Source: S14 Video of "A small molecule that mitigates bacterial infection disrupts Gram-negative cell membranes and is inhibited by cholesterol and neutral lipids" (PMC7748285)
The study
The authors examine JD1, a small molecule picked up in a screen for compounds that act on Salmonella Typhimurium inside macrophages. They test how it acts on bacteria and whether it affects mammalian cells and their membranes.

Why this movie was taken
It is one of a dose series (0.25 to 64 µM JD1) on RAW 264.7 mouse macrophage-like cells; no infection is described for this assay. Cells were pre-stained with Nile red (red), a lipophilic dye that fluoresces when it integrates into membranes, and kept in medium with a low concentration of the dye. The dose here is 32 µM, as printed in the frames; the printed "D13" is not explained. The grey background looks like a transmitted-light image, which the paper does not describe. Single panel, live confocal imaging, 40x objective; the methods describe maximum projections of five images over 15 µm depth. One frame per hour, printed clock 0 to 16 hours. Scale bar 20 µm.

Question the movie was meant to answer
Does this dose of JD1 change the membrane staining, shape or survival of the macrophages over time, and if so, when and how?

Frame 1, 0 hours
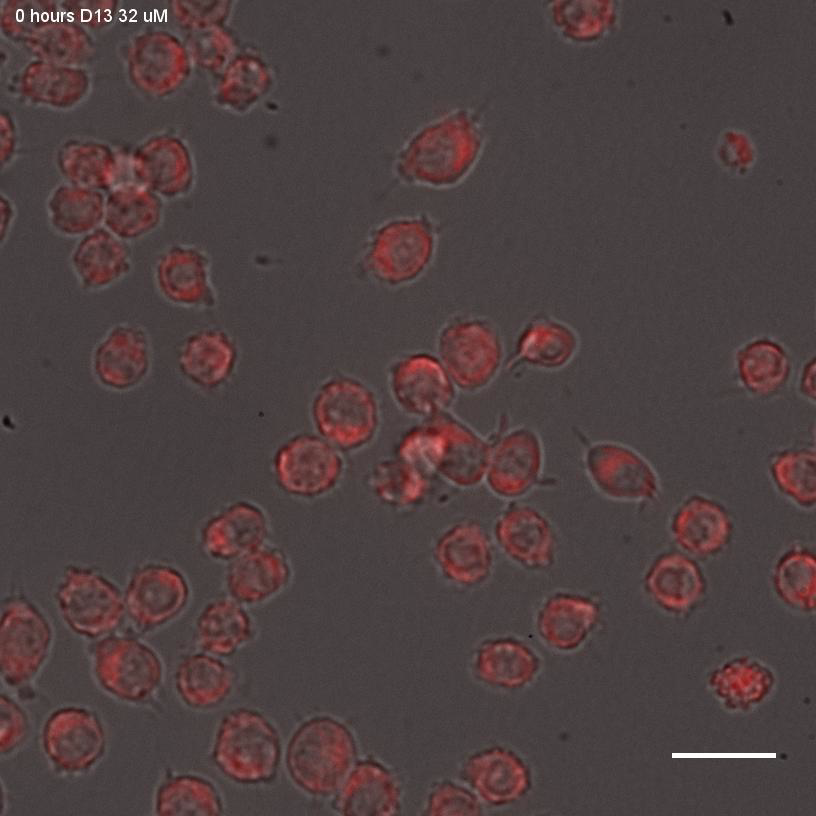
RAW 264.7 cells are adherent, macrophage-like cells that constantly remodel their plasma membrane by ruffling, endocytosis and recycling, supplied by internal membranes of the ER, Golgi and endosomes. Nile red partitions into all of these lipid environments and, in other work, strongly into neutral lipid droplets, so it reports where lipid lies rather than whether a membrane is sealed. The experiment asks whether 32 µM JD1, a compound chosen for its action on bacteria inside macrophages, also disturbs the host's own membranes. Damage could appear as redistributed dye, blebbing, swelling, shrinkage, detachment or loss of cells.

At the start, most cells look intact. They are compact and round, roughly 10 to 13 µm across, single or in small clusters, with fine ruffles and short projections at their edges. A few are stretched with thin tails, showing adhesion and probably crawling. Nile red fills the cytoplasm around a dimmer central nucleus, as expected for abundant internal membranes, and is stronger on one side or at the rim in some cells. One small, shrunken body and one knobbly, granular cell are probably already dying, so a little background death precedes any later effect. The predominant roundness is common in this line and is not by itself evidence of toxicity.

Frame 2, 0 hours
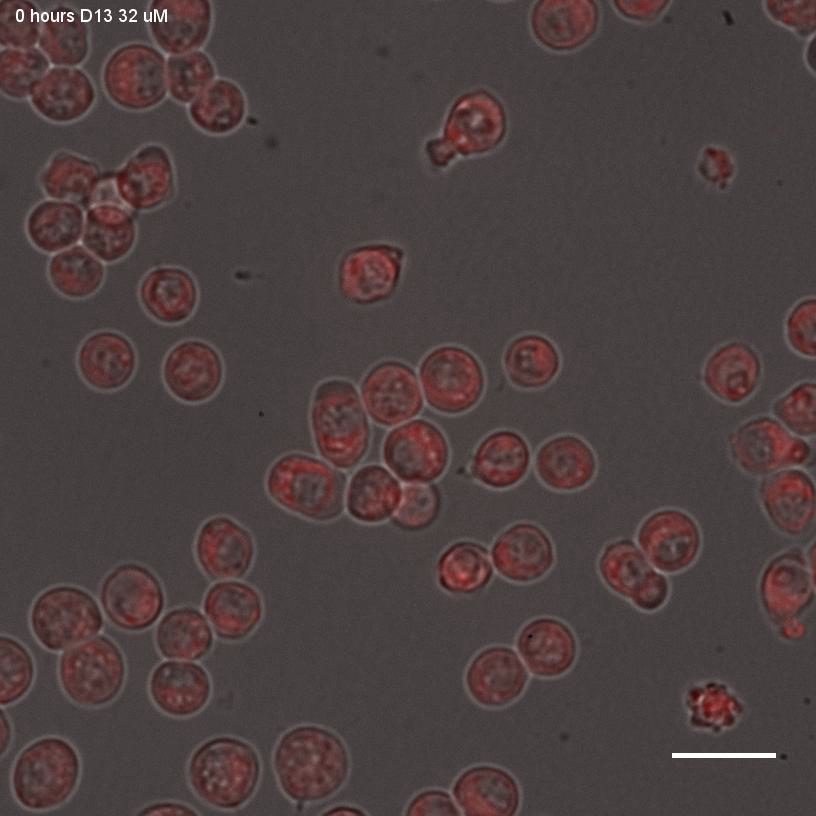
The macrophages have stopped ruffling and rounded up almost in unison. The fine projections and tails of the earlier frame are largely gone, leaving smooth, nearly spherical outlines of unchanged width (about 11 µm), so actin-driven protrusion has probably collapsed or been withdrawn. A few cells instead push out rounded lobes, some poor in Nile red. These look like blebs, where pressure drives membrane away from a weakened cortex.

Nile red is nearly a fifth dimmer and more even, with fewer bright rims. This is not a JD1 effect to lean on: companion movies at 0.25 and 4 µM dim by about as much over the same step while their cells stay healthy, so dye re-equilibration, bleaching or focus explains it well enough. Cell number is similar and most cells keep an outlined body and a dim nuclear region, so this is a shape response rather than widespread death. The already knobbly cell has become more fragmented.

Both frames print 0 hours, but the series is hourly and each even hour is printed twice, so about an hour has passed. At 16 µM the fine spikes also disappear over this hour, yet stretched cells keep their tails; at 4 µM tails persist too. Withdrawal of tails together with blebbing is therefore the part that looks particular to this higher dose, through membrane, cortex or energy supply.

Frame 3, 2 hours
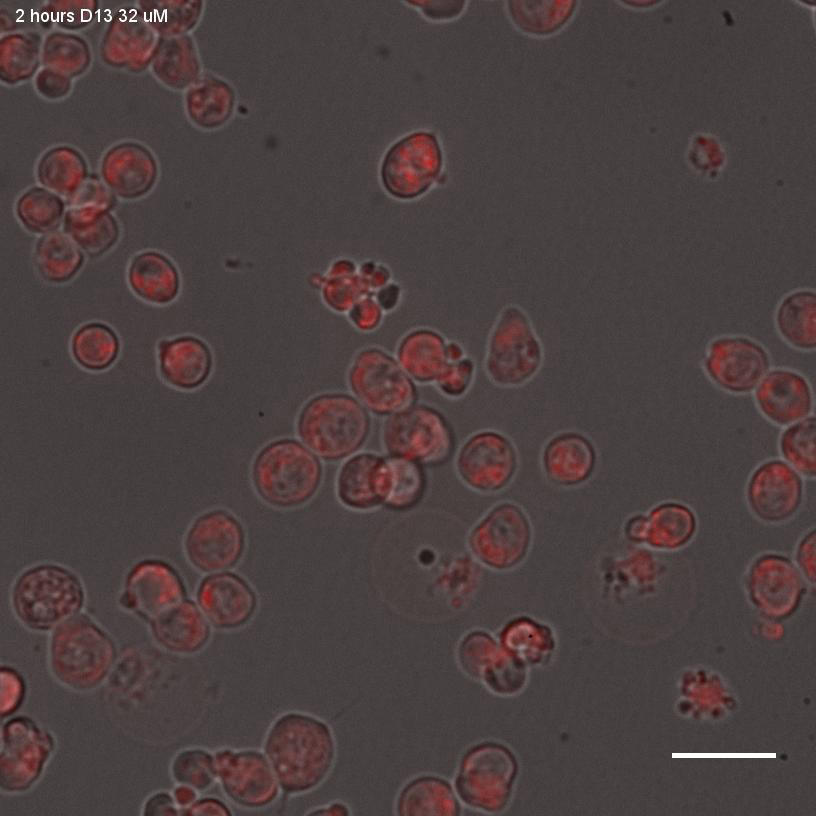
Macrophages are now dying in at least two ways, while most still hold together. Several break into rounded, Nile red-positive pieces. The isolated angular cell of the last frame has probably become a cluster of separate lobes, and others bleb at one edge. This resembles apoptotic fragmentation, in which actomyosin contraction squeezes membrane off a weakened cortex, but no caspase or phosphatidylserine marker confirms it.

Three others have become faint balloons about 20 µm wide, nearly twice a normal cell's width, each around a granular, collapsed remnant. Their low contrast suggests that cytosol has been diluted or lost through a leaky plasma membrane as water entered. This fits lytic death, either primary or following apoptosis. Nile red stays mainly with the remnant, presumably in condensed internal membranes.

Among intact cells, the dye is patchier and some bodies look smaller, suggesting stress and organelle rearrangement. The earlier rounding now looks more like a prelude to injury. Companion movies at 0.25 and 4 µM show no balloons at this stage, while at 64 µM most cells have already become granular remnants. The injury therefore scales with dose and probably comes from JD1, although a vehicle control for this assay is not shown.

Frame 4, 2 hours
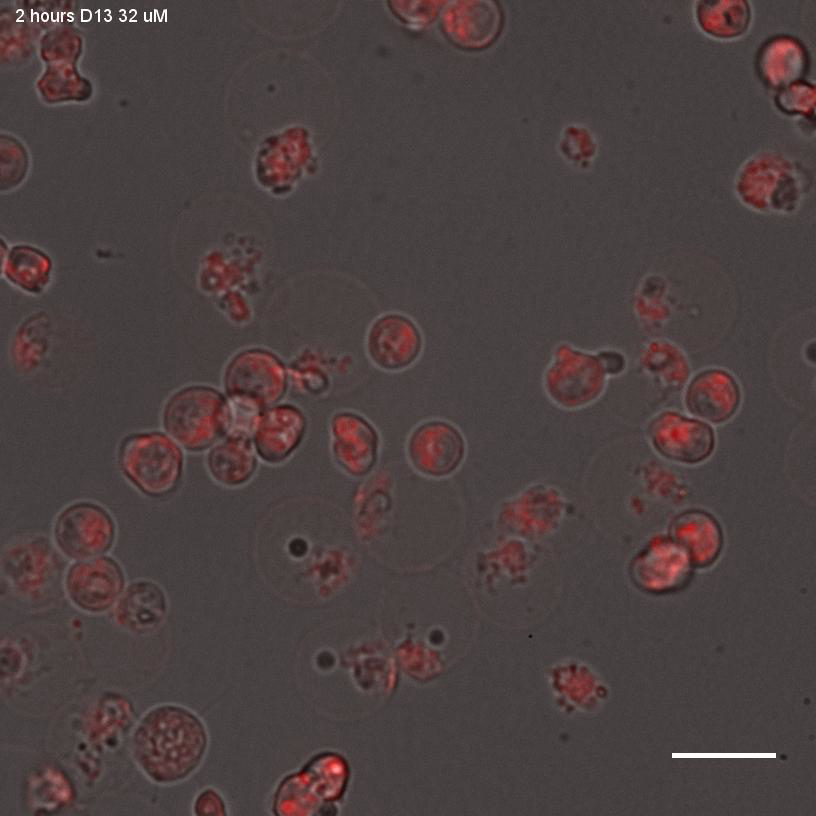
Lytic death is now spreading through the population: the three ballooned macrophages have become a dozen or more, and this is the largest step so far. The field has shifted by about 25 µm, so only cells that can be matched by their neighbours count. Among these, several that were rounded but whole have become granular, Nile red-positive remnants beside or inside very thin, nearly transparent envelopes. No fragmentation was caught in between, so plasma membrane failure may be primary in them. Probably they lost ion control, water entered, and a membrane freed from its cortex swelled while the organelles and nucleus collapsed together.

The lobed fragment cluster and a blebbing neighbour have also ballooned or disintegrated, so the two apparent routes converge; secondary necrosis after apoptosis remains possible there. One earlier balloon has nearly kept its width, suggesting that swelling ends early and leaves a ghost that lasts at least an hour.

Many macrophages, including most of the central cluster, still hold together, so susceptibility varies. The clock again prints 2 hours, but with hourly frames this is about 3 hours, so roughly ten cells ballooned within a single hour.

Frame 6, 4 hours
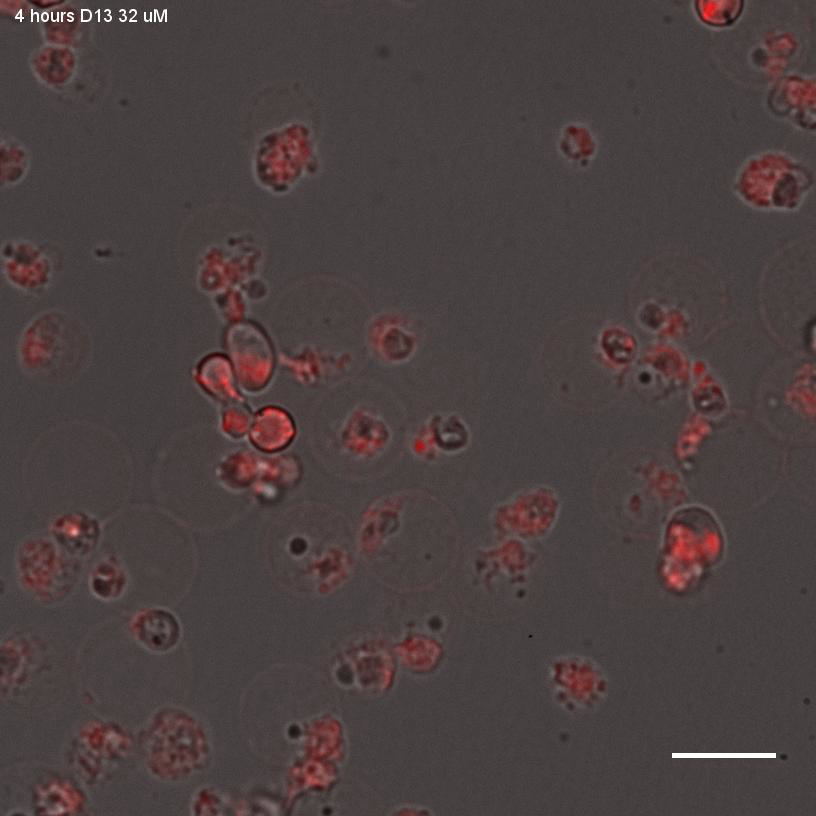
Most of the remaining macrophages have now lysed, and almost the whole population has failed. This is the second of the two frames printed 4 hours, so about 5 hours into the hourly series. The two lone round cells beside the central cluster, the lower-left pair and several right-hand cells have collapsed into granular remnants. Many have a thin balloon next to them. Compact, dye-poor round bodies in several remnants are probably condensed nuclei, with Nile red-positive membranes gathered around or beside them.

In the central cluster, a few cells still have sharp outlines but look badly stressed. One is oval with Nile red concentrated at one end, another pear-shaped, and a third smaller and brighter. A bright body in the right-hand group also keeps a sharp edge. Shrinkage or membrane crowding could concentrate the dye, and extra uptake from the medium is possible. Cell contacts may have delayed death here, but they did not prevent it, because the cluster's lower members have broken down.

Some older envelopes have shrunk or faded, so a ballooned ghost is not permanently stable. The swelling looks passive after membrane failure, and the envelope probably leaks later.

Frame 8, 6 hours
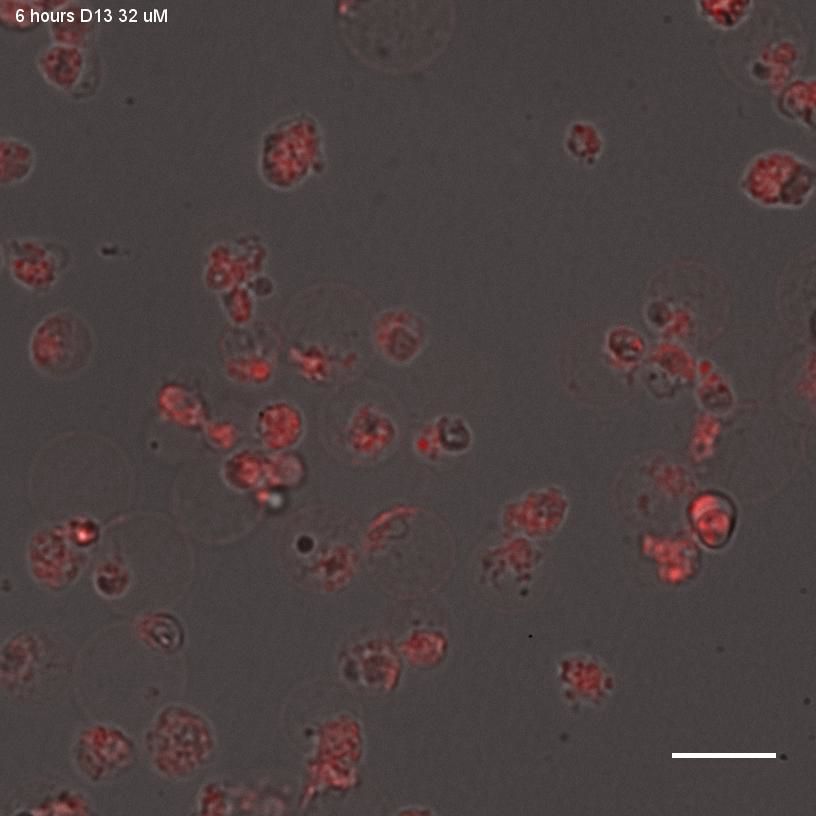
The last holdouts are now losing their plasma membrane barrier, leaving one clearly sharp-edged macrophage. In the central cluster the oval cell lysed first. The pear-shaped cell meanwhile drew out into a longer, tethered form, so it may still have generated force shortly before failing. It and its round neighbour then lost their crisp outlines, and Nile red became granular. Fading of that optical edge fits escape or dilution of cytosolic protein, with membranous organelles left behind. The round cell shows no obvious balloon, so swelling is not an obligatory sign of lysis.

On the right, the bright stressed body has resolved into a granular mass and a compact cell holding a large, rounded internal compartment, possibly a vacuole or swollen nucleus. A new balloon at the upper edge shows that swelling continues, while two older envelopes have shrunk away or vanished, probably torn or emptied. Most other remnants barely change, as expected once active volume control has ended.

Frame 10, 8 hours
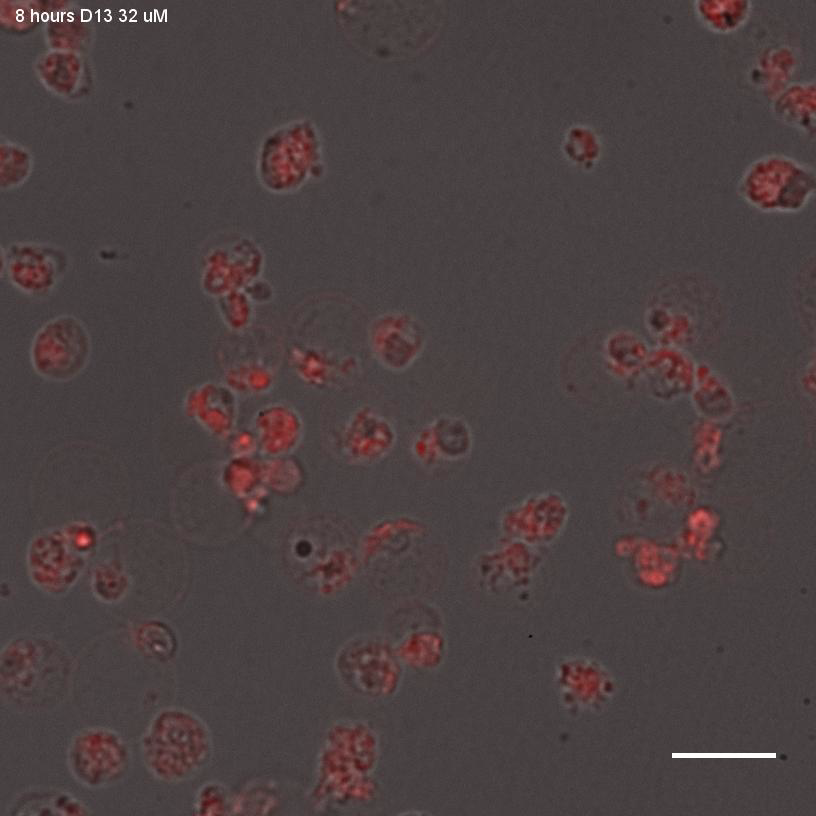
The last clearly sharp-edged macrophage has now lysed, so no cell in view shows convincing signs of an intact barrier. This compact cell on the right, with its large internal compartment, collapsed into a small, granular Nile red-positive mass, and a very thin new balloon appeared beside it, so even the last cell took in water as it failed. Its dark optical edge disappeared, which fits cytosol escaping while condensed membranes stayed behind. Without a viability dye, a few leaky survivors cannot be excluded.

The population has moved from killing to passive decay. The balloons stay smooth and round but are slowly narrowing, from about 17 to 15.5 µm below the central cluster and by about 0.5 to 1 µm at the lower left. A fainter one beside the cluster has lost contrast but can still be traced. Gradual shrinkage fits fluid seeping out through leaky membrane better than tearing. Most remnants keep their Nile red, so membrane lipid persists after barrier loss and dye retention is no sign of viability.

The drawn-out, pear-shaped remnant has shortened toward its cluster. Elastic recoil of its tether could explain this, so its earlier stretching is weaker evidence for active force than I suggested.

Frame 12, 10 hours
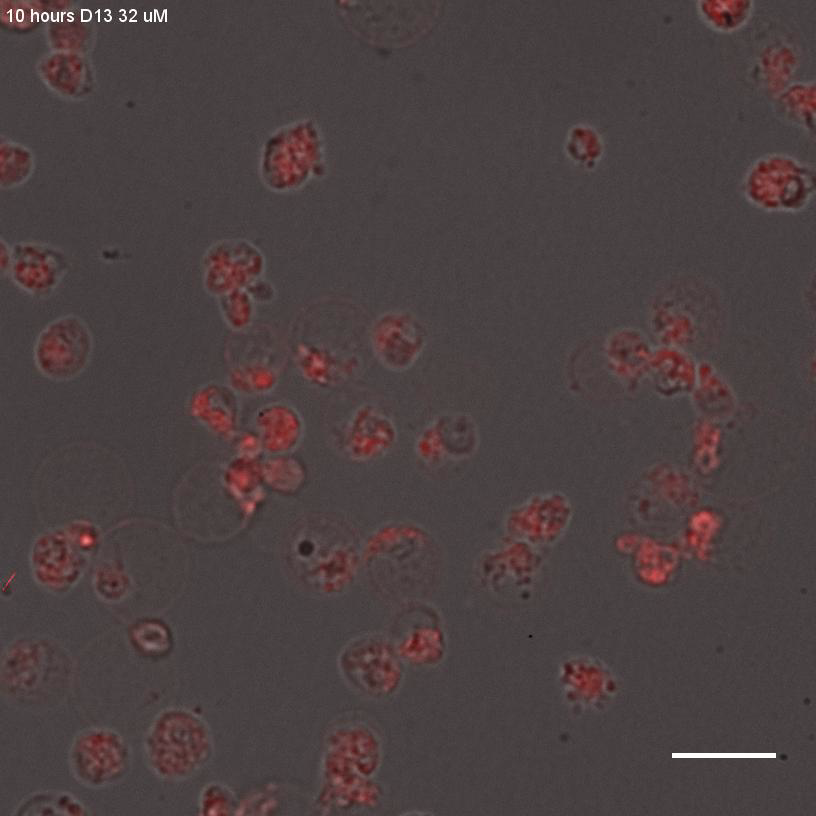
The macrophages have finished dying, and the remnants now change only slightly, with no new lysis, fragmentation or recovery visible over this interval. Nile red keeps the same granular pattern in nearly every remnant, so the collapsed internal membranes remain stable without a living cell around them. No remnant respreads or ruffles, as expected if ATP-driven actin assembly and membrane traffic have stopped.

The large envelopes still exist but continue to narrow slowly: those around the central cluster lose about 1 µm, to roughly 14 to 17 µm, and the one against the lower-left pair falls from about 19 to 18.5 µm. They are therefore probably not at a fixed osmotic equilibrium. Fluid seems to seep out of a leaky membrane under its own tension, or lipid is slowly lost. Their rims look sharper, probably from focus, so differences in rim brightness say little about whether an envelope is intact.

Small changes remain: an oval body at the lower left has turned, and in the right-hand group a compact dye-poor body, perhaps a condensed nucleus, is no longer distinct. Drift or slow decay could explain both.

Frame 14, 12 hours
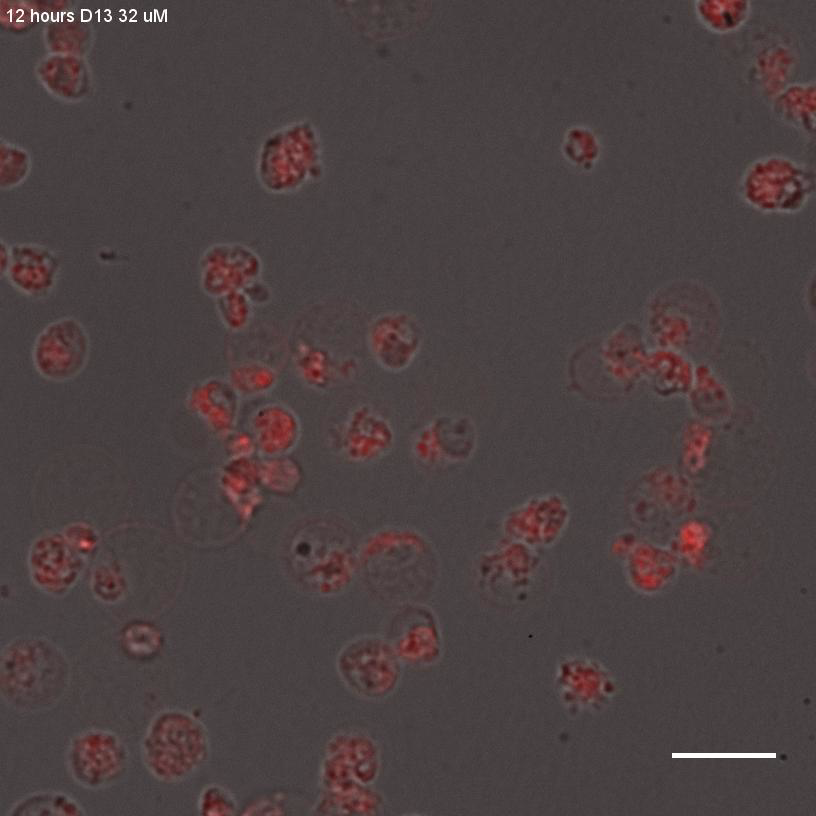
The dead macrophages remain essentially inert, with no further lysis and no respreading or ruffling. Nearly every granular remnant keeps its shape and Nile red pattern, so the collapsed membranes hold together for hours without metabolism. Low dye in the medium may help maintain the staining, so its persistence does not prove that no lipid is being lost.

The thin envelopes change little. The clearest two, below the central cluster and against the lower-left pair, are each about 0.4 µm narrower, close to the limit of what can be measured, and none swells. This continues their slow loss of volume and shows that no osmotic drive inflates them. Rims have sharpened in the right-hand group but faded in parts of the central cluster and at the lower left; these opposite changes fit a small focus shift better than renewed swelling or widespread tearing.

The small changes look passive. In the right-hand group, the bright remnant has become more compact and its neighbour's side lobe less distinct, probably through settling or slow disintegration. The oval body at the lower left now looks rounder, which supports simple turning of a loose fragment.

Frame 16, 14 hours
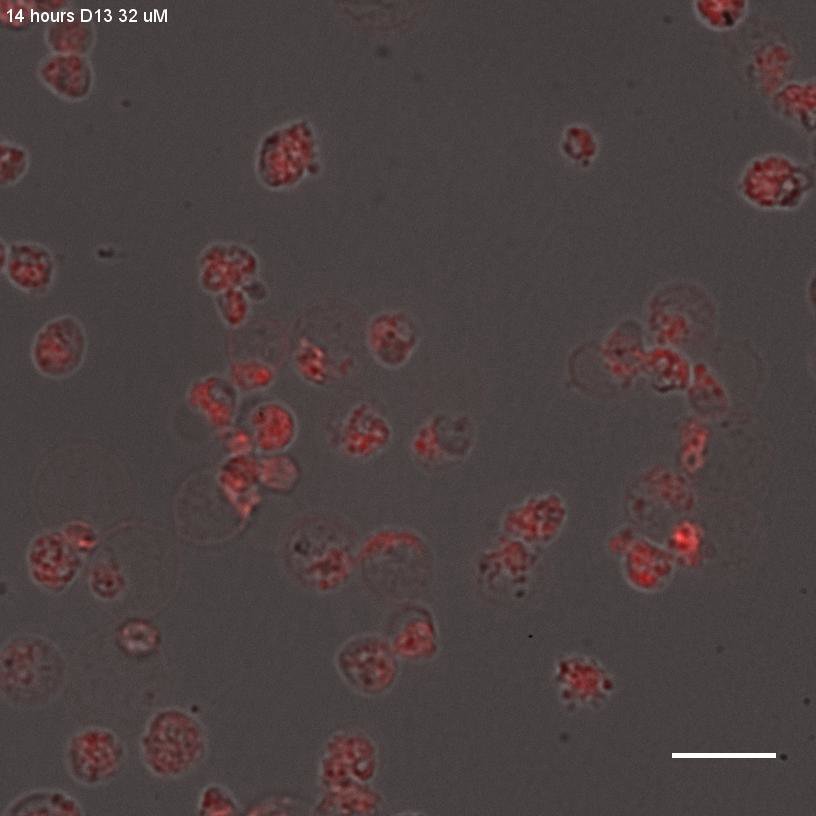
The macrophage remnants stay inert: none lyses, balloons, respreads or ruffles, and most keep their shape and granular Nile red pattern. The population reached this end state hours ago, and nothing suggests that any cell recovers while JD1 is presumably still present. The envelope below the central cluster has narrowed slightly, from about 14.2 to 13.5 µm, and the one against the lower-left pair to just under 18 µm, while a third at the left holds about 19 µm. They behave as passive membrane shells, some of which still lose fluid slowly.

The few local changes look like slow breakdown. A dense, compact, dye-poor body inside one central balloon, perhaps a condensed nuclear fragment, turned irregular and then faded, while similar specks in a nearby remnant stay dark, so a uniform focus change does not fully explain it. It may be dissolving or shifting out of the focal plane. The bright Nile red spot on the lower-left pair has also dimmed, probably because a lipid-rich fragment dispersed or turned.

A few compact remnants have smooth outlines and no balloon; their immobility suggests death but cannot prove barrier loss.

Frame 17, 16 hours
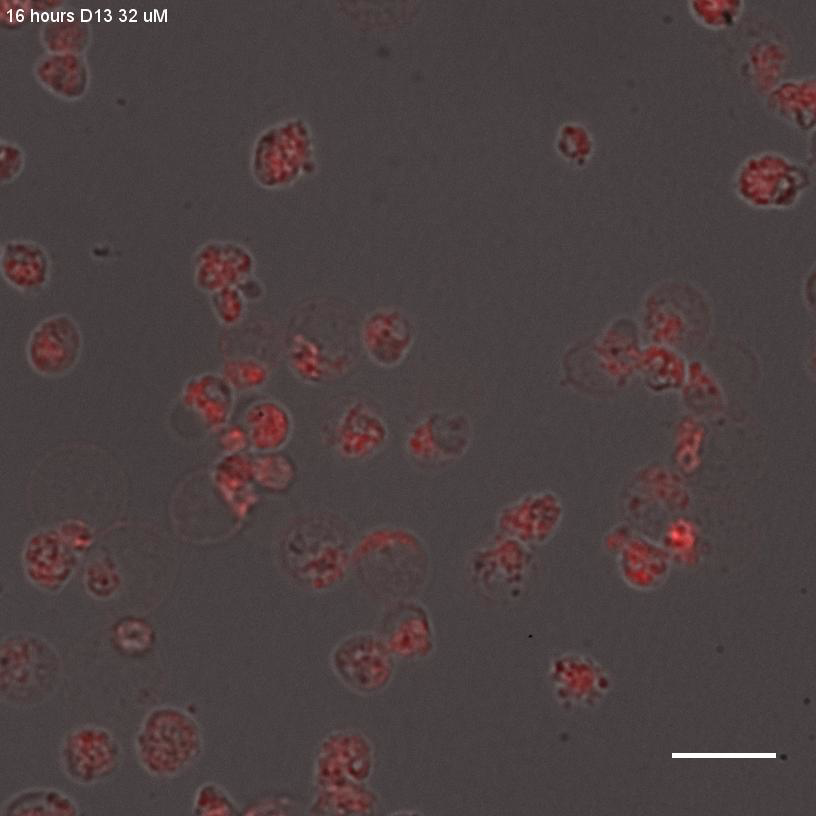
The macrophages are still dead and inert at the end of the recording: none lyses, swells, respreads or ruffles over this last hour. The remnants shift together by about 1 µm with their spacing unchanged, which is drift of the field rather than crawling. Granular Nile red persists in the collapsed bodies, and the brightest remnant in the right-hand group stays bright, so its lipid-rich material has not dispersed. The large envelopes barely change over this step, at about 13.5 µm below the central cluster and 17 to 19 µm at the lower left. The thin shell above the central cluster and those at the right edge of the right-hand group look fainter, from slow membrane loss or a small focus change.

Across the movie, the cells rounded within about an hour, lysed mostly between 2 and 5 hours, and lost their last sharp-edged member by 8 hours. The debris then stayed in place while several envelopes slowly shrank, the clearest to about half their earlier volume. This fits plasma membrane failure at 32 µM JD1, probably through lost ion and volume control. Companion movies support a dose effect: cells multiply at 0.25 µM and lyse faster at 64 µM. Whether JD1 permeabilizes the membrane directly or first disables metabolism cannot be decided here.

